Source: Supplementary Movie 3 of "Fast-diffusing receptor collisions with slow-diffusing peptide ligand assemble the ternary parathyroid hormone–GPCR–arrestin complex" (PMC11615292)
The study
The authors label the parathyroid hormone type 1 receptor (PTH1R, a GPCR), its peptide ligands and β-arrestin2, and track single molecules at the plasma membrane of live cells by TIRF microscopy.

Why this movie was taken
It is the inverse-agonist counterpart of a movie made with the agonist PTH. Cells (HEK293, by the paper's general methods) express PTH1R fused to mNeonGreen, shown in gray, and receive IA-PTH, a TMR-labelled inverse agonist (PTHrP 7-36), shown in red. It is a single, strongly enlarged two-colour view; the label "PTHR-IAPTH" appears in the last frame. A yellow line marks the receptor's path where receptor and ligand are detected together (within 80 nm). Magenta circles are not explained; they probably mark spots detected by the tracking software. Camera pixels are 85 nm and exposure 25 ms per colour according to the methods; the movie has no clock or scale bar, and its playback speed is not stated.

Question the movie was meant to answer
How does a receptor molecule move while it is detected together with the inverse agonist?

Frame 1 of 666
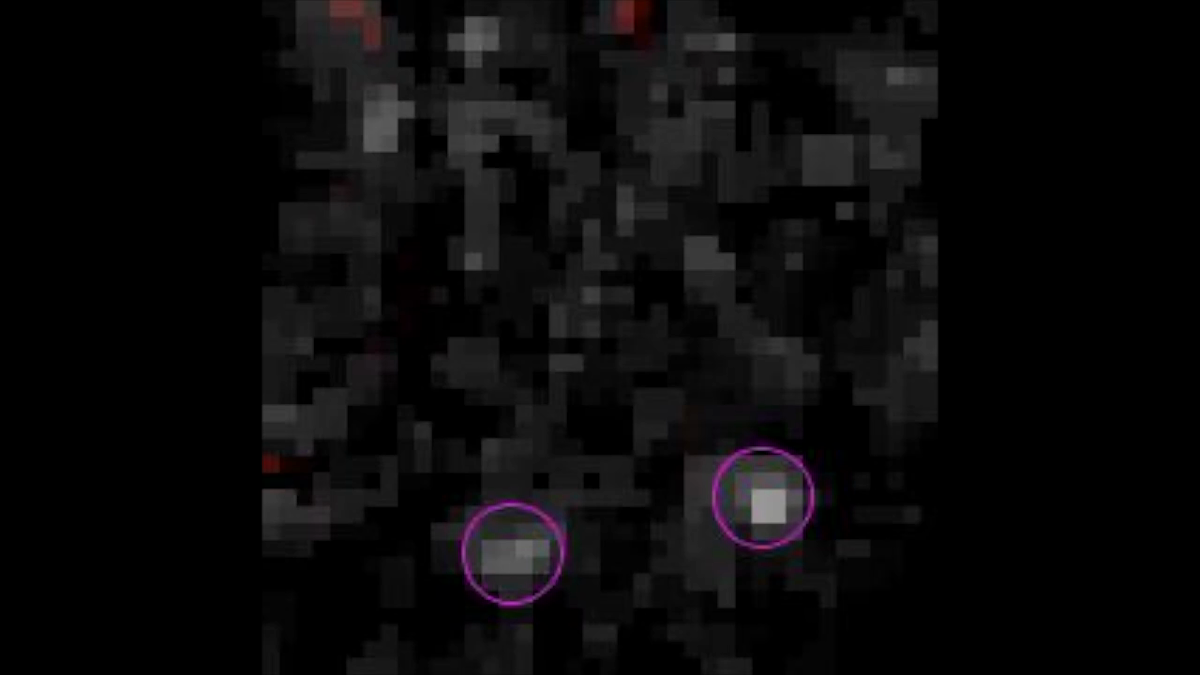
PTH1R, a class B GPCR, sits in the plasma membrane of a living cell, probably HEK293, and diffuses laterally in the bilayer. From other work, the C-terminal part of PTH or PTHrP docks on the receptor's large extracellular domain, then the peptide's N-terminus enters the transmembrane core and drives coupling to Gs, cAMP production and later β-arrestin recruitment. IA-PTH lacks the first six residues, so it should occupy the receptor without switching it on. A PTHrP(7-36) analogue carrying D-Trp12 and other substitutions lowers the basal cAMP signalling of constitutively active PTH1R mutants [PMC10238420]; whether the peptide here carries the same substitutions is not stated. The experiment asks how a receptor moves while holding such a ligand, since mobility can reflect its partners, its confinement, or capture in clathrin-coated structures.

At this moment two PTH1R-mNeonGreen spots stand out from a dim, uneven background and are circled, probably as detections. They lie about 1.3 µm apart if each block is one 85 nm camera pixel, making the field about 3.4 µm wide. Each could be a single receptor or a small cluster; brightness alone cannot decide. The clear IA-PTH signals lie at the field's margins, away from both receptors, and no co-detection path is drawn. Neither receptor therefore shows convincing ligand association yet, although an unlabelled or bleached peptide would go unseen. One frame says nothing about mobility.

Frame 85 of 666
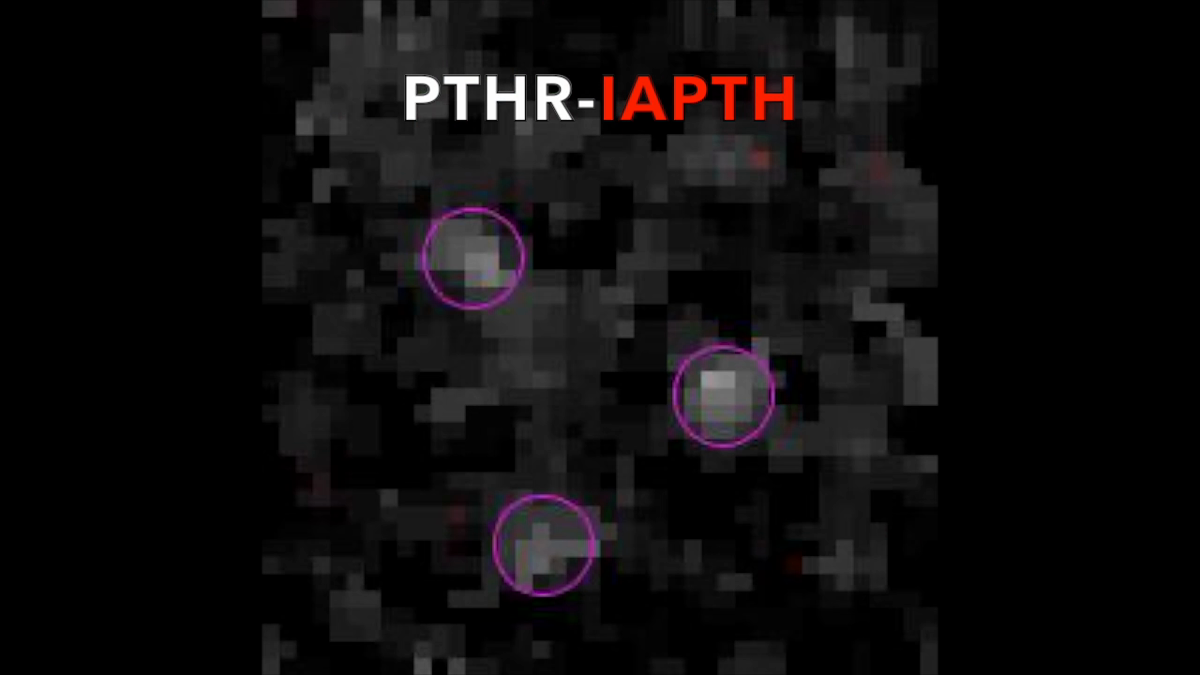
The receptors sample the membrane unevenly, one held nearly in place while others roam, and none visibly keeps IA-PTH yet. One of the two starting receptors stays within about 0.2 µm of one spot throughout, even where its detection briefly lapses. That suggests confinement, perhaps by a cytoskeletal corral, scaffold or clathrin structure, though no marker here distinguishes these.

The other starting receptor shifts only about 0.2 µm over the first twenty frames and is then lost. Later a mobile receptor, which may or may not be the same molecule, shifts by up to about 0.7 µm within a few frames, as expected for free diffusion. A third, nearer the opposite edge, moves about 0.5 µm and then slows.

IA-PTH crosses the patch quickly. From about frame 73 to 83 a bright ligand signal changes place by roughly 0.4–0.7 µm every two frames, passing about 0.35 µm from the confined receptor and later about 0.65 µm from the mobile one before disappearing. If it is one peptide, such movement rules out sticking to the coverslip; it could be peptide gliding close to the membrane, a mobile undetected receptor carrying it, or several peptides in succession. Neither receptor follows it and no co-detection path is drawn, so these motions serve as a baseline without detected ligand.

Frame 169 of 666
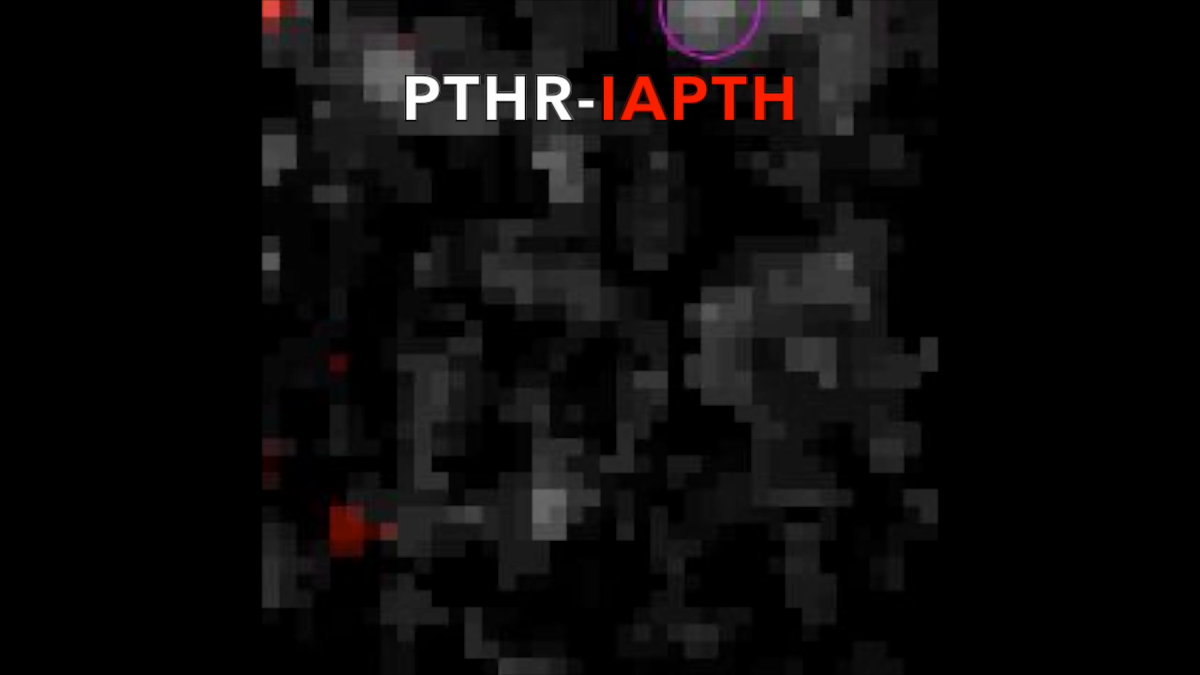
The confined PTH1R keeps its place while its neighbours exchange quickly, and IA-PTH returns to one nearby site without joining it. The confined receptor wanders over about 0.3 µm with no net travel; it is detected until just before this view, where its fluorescence remains. A membrane corral or scaffold would allow such local jiggling, although localisation error for so dim a spot accounts for part of it, and inverse agonist is not visibly needed. Other receptors are detected only for a few frames at a time, up to three in one part of the field. Fast diffusion, mNeonGreen blinking or bleaching, and movement out of the field could all contribute.

IA-PTH lights up again and again about 1 µm from the confined receptor. From about frame 147 to 161 it comes back to within roughly 0.1 µm of the same point, apart from one broad, elongated flare. Returning to one point suggests a peptide held there and blinking, or successive peptides visiting one site, more than peptide drifting through. The site could be an undetected receptor or a spot on the coverslip. Without a co-detection path, proximity is not evidence of binding.

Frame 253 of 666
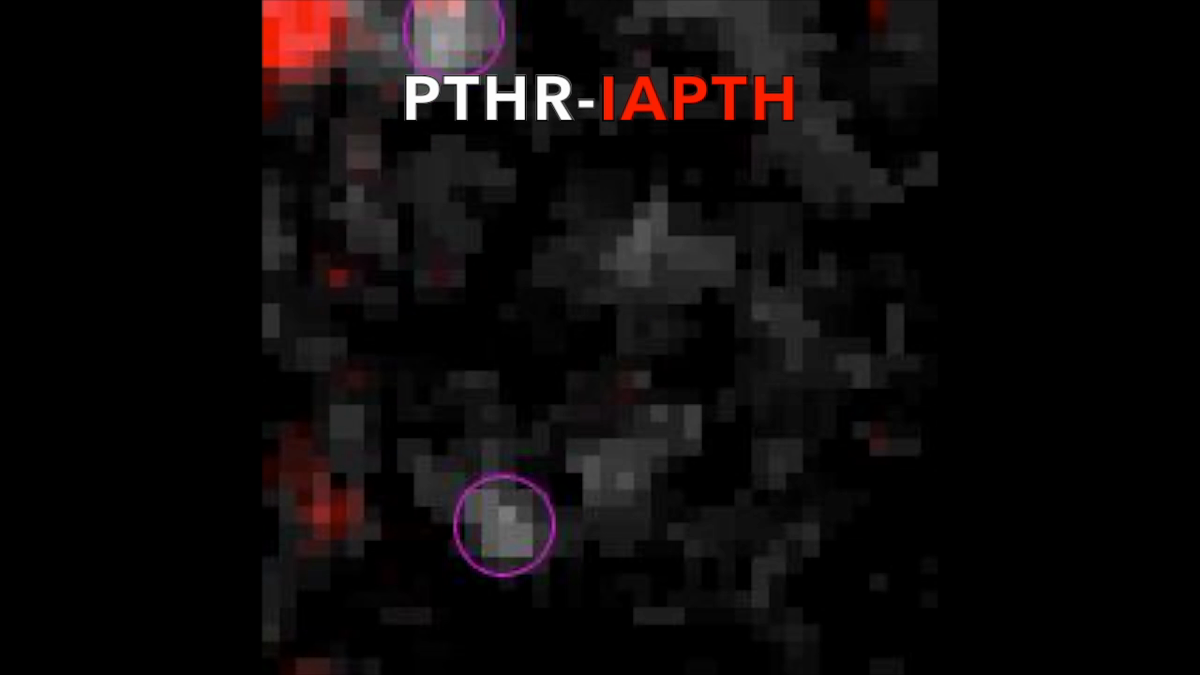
Membrane confinement persists for one PTH1R while receptors around it turn over, and IA-PTH now comes close to a different receptor. The confined PTH1R is detected in many views and has shifted about 0.15 µm by the end, still within the small area it has explored from the start. If this is the same molecule or cluster, as its steady place suggests, a corral or scaffold is holding it without visible inverse agonist: its displacement no longer grows with time.

Another PTH1R, about 1 µm away, behaves quite differently. Between about frames 207 and 233 it is detected repeatedly, shifting by 0.3–0.7 µm within a few frames before it is lost. If it is one molecule, mobile and confined receptors coexist side by side in the same membrane.

IA-PTH dwells at the field's edge around frames 231–241, and dim ligand then shows again at the nearby site it has visited before. At the end IA-PTH flares strongly in a corner about 0.8 µm from a third receptor, with weaker ligand signal overlapping that receptor's edge. This could be an approach, a second bound peptide or spread from the bright source, perhaps several peptides. With no co-detection path drawn, binding remains unproven.

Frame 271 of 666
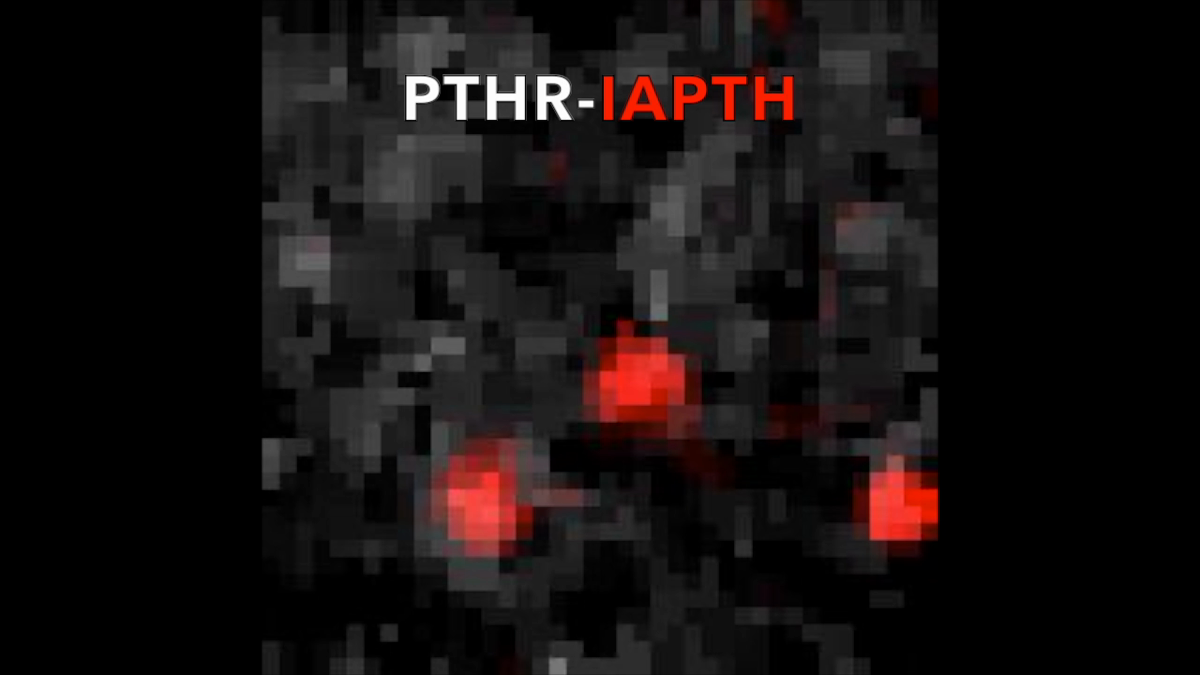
IA-PTH is travelling through this patch of membrane, and it does so together with a PTH1R. A peptide leaves the site where ligand had been lighting up and advances steadily, covering about 0.7 µm by this view. At frames 261 and 263 a PTH1R is detected on it, centres within about 0.1 µm, while both are still about 0.7 µm from the confined receptor's place. The receptor detection then lapses while the ligand keeps moving and brightens. Two overlaps on a moving ligand fit a bound complex better than molecules crossing, although no co-detection path is drawn yet and successive arrivals are not fully excluded. Moving like this, the peptide is neither stuck to the coverslip nor held at a fixed site any longer.

It ends roughly 0.15 µm from where the confined receptor was last detected. That receptor was seen in place just after the last view; the next detection nearby lies about 0.4 µm away, so it may have escaped, blinked or bleached.

Two other IA-PTH spots arrive. One barely moves, and the other settles after a first shift, as expected for peptide held on an immobile receptor or stuck to the coverslip.

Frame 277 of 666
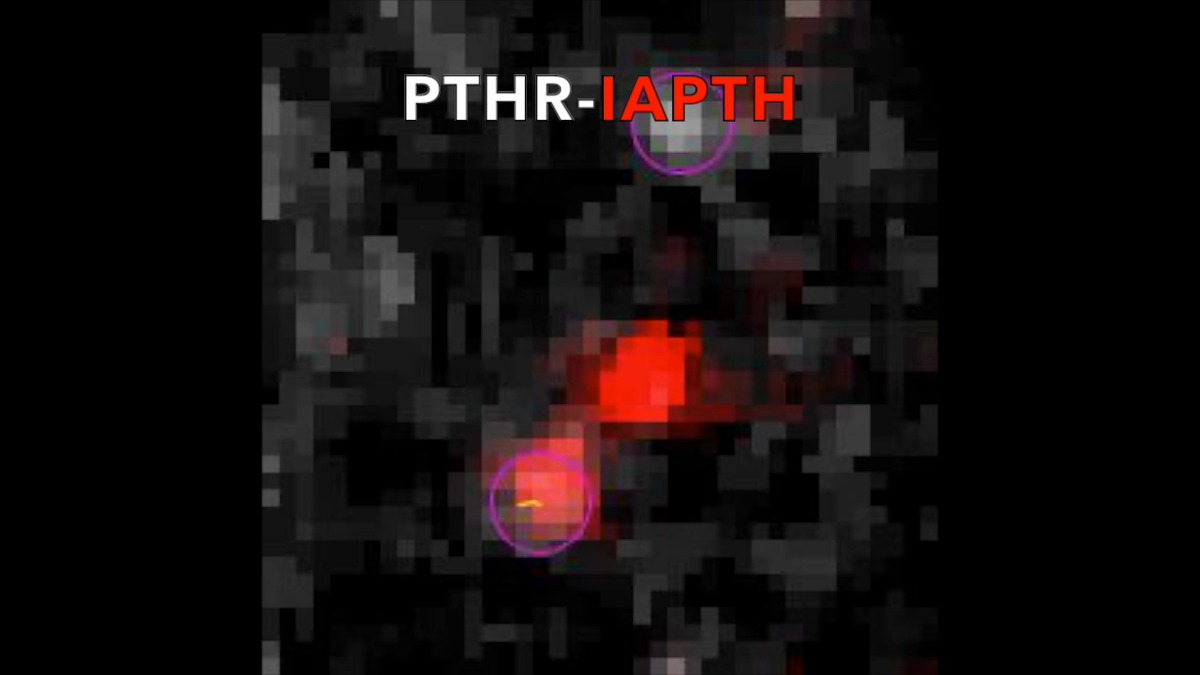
A PTH1R is now carrying IA-PTH, or at least moving with it: a receptor is detected again on the travelling ligand at frame 275, and the first co-detection path is drawn by this view. The peptide had come in from about 0.7 µm away with a receptor detected on it earlier, so this is more likely a complex that arrived together than the confined receptor catching a peptide where it sat. The gap in detection would then be a dim or blinking mNeonGreen. PTH1R shifts about 0.12 µm and the ligand moves the same way, in the direction it was already heading. A single short step cannot separate free diffusion from confined jiggling.

The neighbouring IA-PTH stays put within about 0.03 µm without a detected receptor, so it may be stuck to the coverslip or bound to a dark receptor; it also shows that the complex's motion is not a drift of the cell or stage. Another stationary ligand spot fades in place through blinking, bleaching, dissociation or departure. Farther off, a receptor without clear ligand seems to cover about 0.5 µm before slowing, if it is one molecule.

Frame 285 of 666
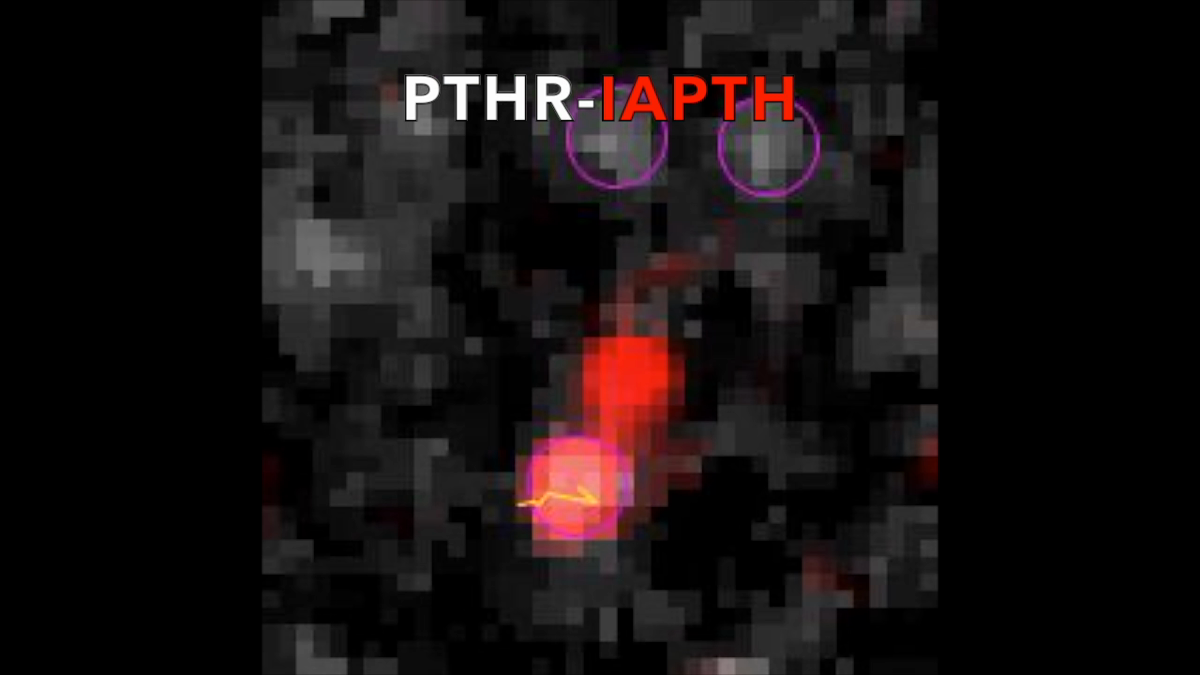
The PTH1R–IA-PTH pair stays together while it moves, which strengthens the case for a bound complex over a chance crossing. The ligand spot shifts with the receptor, and the co-detection path now spans about 0.4 µm. PTH1R first edges forward by less than 0.1 µm, then jumps about 0.25 µm and turns back by roughly 0.12 µm. Uneven steps with a reversal are what thermal diffusion in the bilayer would give, so an inverse agonist need not immobilise its receptor. The path is still too short to exclude a corral.

The receptor signal brightens by nearly half in the last step, while the neighbouring ligand spot, just as bright in IA-PTH, shows almost none, so this is not spillover from the peptide's dye. A second receptor joining, membrane lying closer to the coverslip, or a fluctuation would all brighten it.

The neighbouring IA-PTH stays within about 0.1 µm, still without a detected receptor. The more distant IA-PTH that had faded flares again around frame 281, within about 0.1 µm of its earlier place, so it was probably a blinking peptide held there, or a second one reaching the same site. Two receptors without clear ligand are detected farther off; either could be the one seen there earlier.

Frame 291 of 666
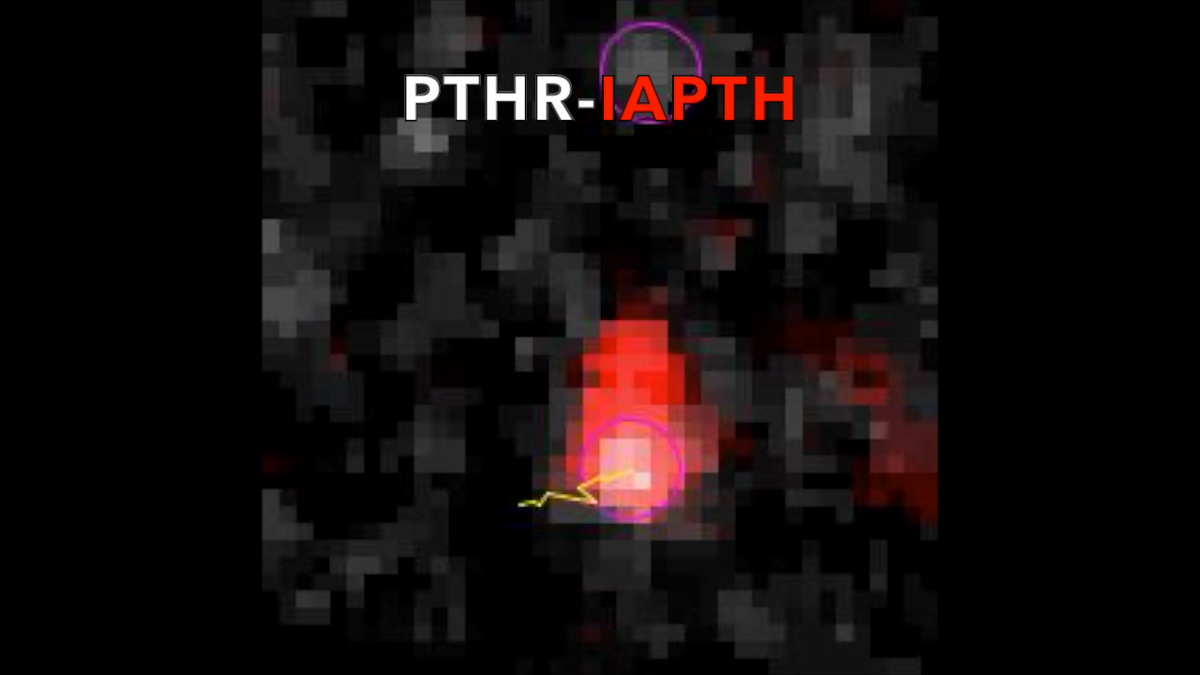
The inverse-agonist-occupied PTH1R keeps diffusing with its ligand and has now travelled beyond the area that held the earlier confined receptor. PTH1R barely moves at first, then advances about 0.1 µm and another 0.15 µm, with IA-PTH signal following it. The co-detection path now spans roughly 0.6 µm end to end, against about 0.25 µm explored by the confined receptor. This weakens the idea that the complex sits in a corral that small, though a larger domain, or hops between domains, would still fit. The forward run after the reversal need not mean directed transport, since random walks contain such runs.

The neighbouring IA-PTH stays nearly fixed, still without a detected receptor. The pair now lies about 0.55 µm from it and their signals merge, making ligand assignment less certain; nothing shows the two interacting. Elsewhere, receptors without clear ligand turn over quickly. Faint, spread-out IA-PTH appears once on the far side, perhaps passing peptide.

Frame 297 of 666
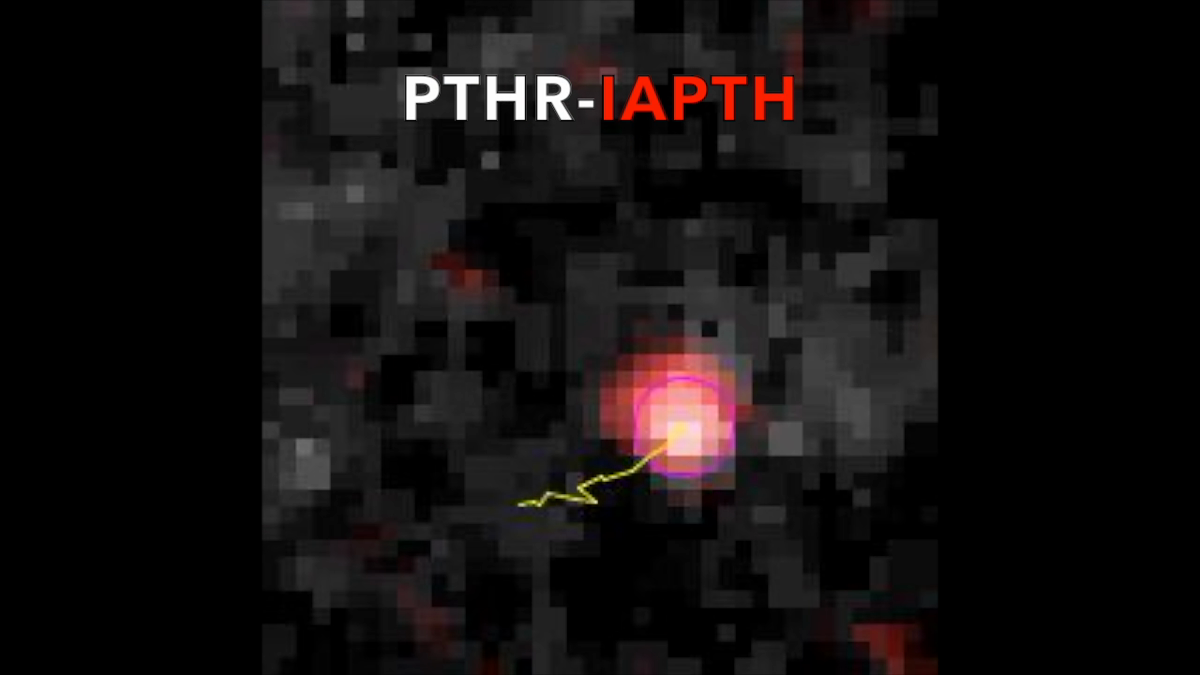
The PTH1R–IA-PTH complex is still diffusing intact, and its ligand can now be assigned with more confidence. The neighbouring IA-PTH, which had merged with the pair's signal, disappears within one view while strong IA-PTH remains on the receptor, so the pair's ligand signal was not just spillover from that neighbour. The sudden loss, with no remnant left in place, fits one-step TMR bleaching or release of a single peptide; these frames cannot separate the two.

The receptor advances about 0.13 µm, then about 0.17 µm over several frames, and then barely shifts (about 0.03 µm). The co-detection path now spans roughly 0.9 µm, further weakening confinement in a small corral. The run in one direction and the final short step are both compatible with random diffusion, and one small step is too little to call capture.

Diffuse IA-PTH appears briefly beside the complex and then clears, probably a fast-moving peptide. The unoccupied receptor higher up is no longer detected.

